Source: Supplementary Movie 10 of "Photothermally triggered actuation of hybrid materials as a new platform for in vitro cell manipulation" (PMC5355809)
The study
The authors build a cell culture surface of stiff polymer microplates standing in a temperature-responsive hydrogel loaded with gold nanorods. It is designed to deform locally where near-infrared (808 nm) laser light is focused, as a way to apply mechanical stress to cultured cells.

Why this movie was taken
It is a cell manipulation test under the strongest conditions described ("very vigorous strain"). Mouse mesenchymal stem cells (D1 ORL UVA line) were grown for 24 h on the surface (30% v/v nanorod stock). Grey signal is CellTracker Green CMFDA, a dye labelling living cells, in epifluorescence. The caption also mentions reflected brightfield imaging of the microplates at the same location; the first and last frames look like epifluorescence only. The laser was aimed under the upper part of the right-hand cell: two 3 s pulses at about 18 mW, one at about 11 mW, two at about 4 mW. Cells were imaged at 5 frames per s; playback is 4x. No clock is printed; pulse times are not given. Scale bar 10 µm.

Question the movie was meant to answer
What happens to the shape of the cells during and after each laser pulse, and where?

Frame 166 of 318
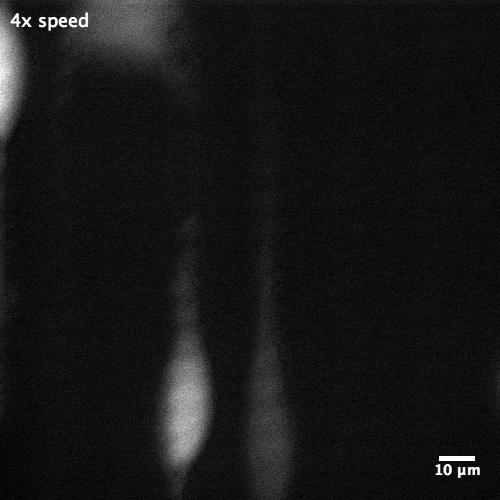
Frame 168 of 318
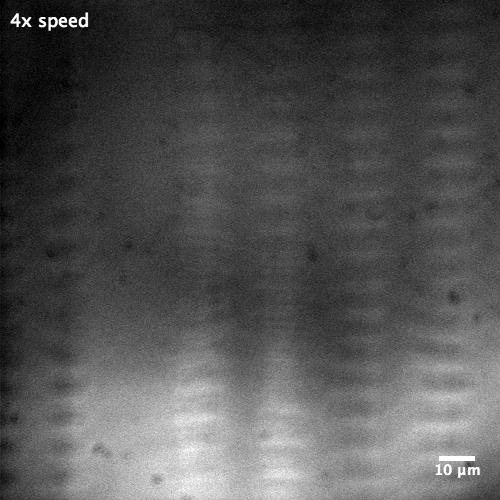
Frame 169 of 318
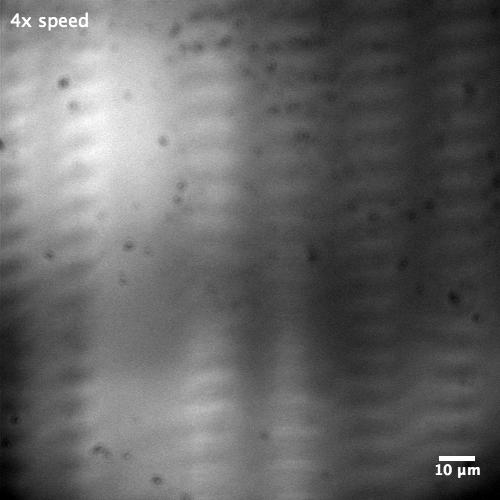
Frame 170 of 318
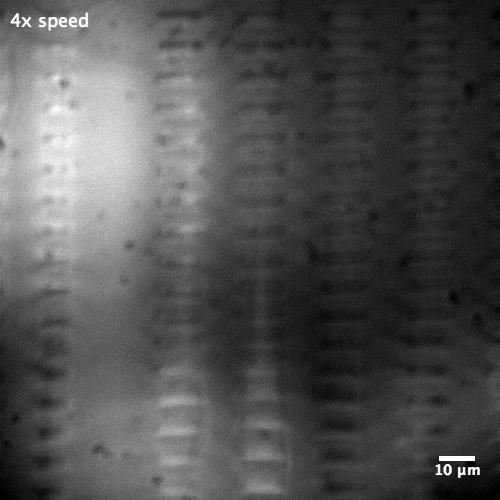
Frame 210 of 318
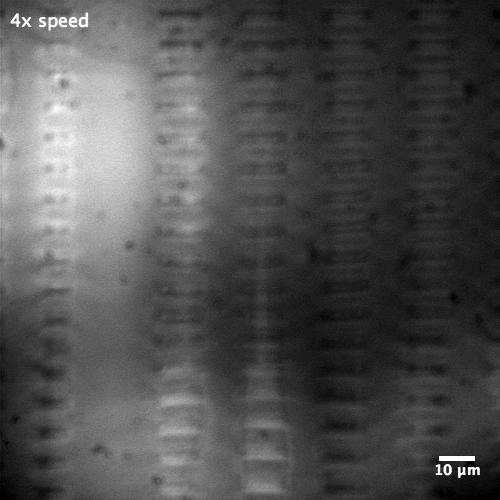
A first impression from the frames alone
Targeted stretch of the cell permanently loses its plate-linked crossbands while the rest of the cell keeps them. Seen: crossbands in this taper at the start and again after the fourth pulse (frame 164) are almost gone in frames 290-318, where the outline is a smooth cone, while the same cell's body and the left spindle are banded in the same frames. Inference: the surface elsewhere recovers, so this may be a change in the cell-plate relation, such as local peeling that leaves the taper bridging plates under tension, redistribution of cytoplasm, or cortical remodelling. The onset lies between 165 and 287, which includes the probable fifth and supposedly weak pulse, so cumulative strain or fatigue of adhesions is possible. A cell that keeps its ends while its middle lets go would be invisible to dye-retention or rounding criteria for damage.

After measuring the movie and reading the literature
Stretched part of one cell loses its crossbands
In one stem cell pulled by five laser pulses, the pulled stretch lost its bright crossbands while the rest of the cell and its neighbour kept theirs and the plates alongside swung back into place, but whether that stretch let go of its plates was not tested.

What was not tested comes first: there is no z-stack or adhesion stain, so nothing here shows directly that the cell let go. The effect is seen in one targeted cell and in neither of two gentler experiments.

Spindle cells on this surface look striped because each stiff plate beneath them shows as a brighter crossband. Adhesions in this system form on plate tips (Fig. 6), so bands are a plausible but indirect sign of how a cell sits on its supports.

In the pulled taper the bands do disappear. Fractional contrast falls from 0.170 to 0.025, while the same cell's body (0.128 to 0.137) and far process (0.341 to 0.363) and the neighbour's process (0.340 to 0.309) keep theirs. The final frames are slightly blurrier, by up to about a fifth in the neighbour's edge sharpness, but its bands survive that.

Timing differs from the first reader's account. Contrast had dropped to 0.095 after the first pulse, returned to about 0.13 after later pulses on displaced plates, and was lost between frames 165 and 286, which includes the fifth pulse.

A further test asked whether the plates there were still bent. Faint plate signal just outside the taper was displaced by about 11 px after pulses two and three. In frames 305-318 it was back within 0.1 px of its starting phase, at similar strength. So plates beside the taper were visible and in place where the taper itself showed no bands. Against this, the same signal was still about 4 px off in frames 287-292, when bands were already missing, and beside the body it ended 5 px off. I withdraw my earlier use of frame 282, whose cited plates lay mostly above the taper.

Local release or slip from about two plates is my leading account (about 45%). Cytoplasm filling the gaps with adhesions intact is close behind (about 30%): the taper became somewhat brighter, although it was brightest while bands were still present. A small vertical difference at the plate tips (about 18%) remains open because bands also fade reversibly with tilt. 

'Permanently' is unsupported. The movie ends 120 frames after the last pulse, and the image two hours later resolves bands in neither cell.

The paper prints the smooth taper (Fig. 7e, Supplementary Fig. 23b) but calls morphology not discernibly different. Incomplete recovery through slip or plastic deformation is already proposed for stretched fibroblasts (PMC6299284). What is left as new is one example of a change confined to the pulled segment. A z-stack with an adhesion marker after one strong pulse would decide.

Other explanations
1. Cytoplasm or cortex filled the gaps while adhesions held: about 30%. For: taper signal relative to the left cell 0.134 to 0.146-0.149, gaps brighter. Against: that ratio was higher still (0.170) at frames 161-165 when bands were present, and band peaks fell. Not separable here.
2. Small vertical or angular difference of plates under the taper, attachment intact: about 18%. For: band contrast depends on tilt and focus. Against: plate signal beside the taper recovered in phase and amplitude by 305-318.
3. Global focus, bleaching or display: under 5%. Edge sharpness 0.135 to 0.121 (289-292) and 0.131 (305-318), left cell 0.179 to 0.142 and 0.162, so slight blur exists, but it does not remove bands in the controls, and no frame in 285-318 restores the taper bands.
4. Heated PNIPAAm sticking to the membrane: a few per cent; untested.

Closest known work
Nearest opened: PMC6299284 (passages): stretched and released fibroblasts fail to recover baseline traction, attributed to plastic deformation or focal adhesion slip. Same: incomplete recovery after stretch. Left as new: its confinement to the pulled segment of one cell, read from plate bands rather than traction.
PMC5355809 (opened; source): same images, concludes full recovery.
PMC10498418 (opened, passages): related gold-nanorod gel citing this platform; no local band loss or detachment in the passages read.
Abstracts only: PMC2917357, PMC2675060 (fluidization after transient stretch); PMC3495948 (model, stretch destabilizes adhesions).

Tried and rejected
Withdrawn from my first report: I cited frame 282 plates at y=194-341 as lying under the taper; most of those rows are above it. In the likely taper rows frame 282 is less clear (right column 342, 375, 399; empty columns 341, 371, 406 and 341, 376, 400), and plate edges could not be read there. A check fluorescence phases replace that evidence.
Also rejected: a pulse at frames 14-16; focus, bleaching or field position as sole cause. Movie 13 late groups in a check were contaminated by wrapped edges and replaced by a check. A check failed and was rerun as a check. Emp2 fits in the lowest rows at frames 108-292 are corrupted by the scale bar or another cell and were ignored.

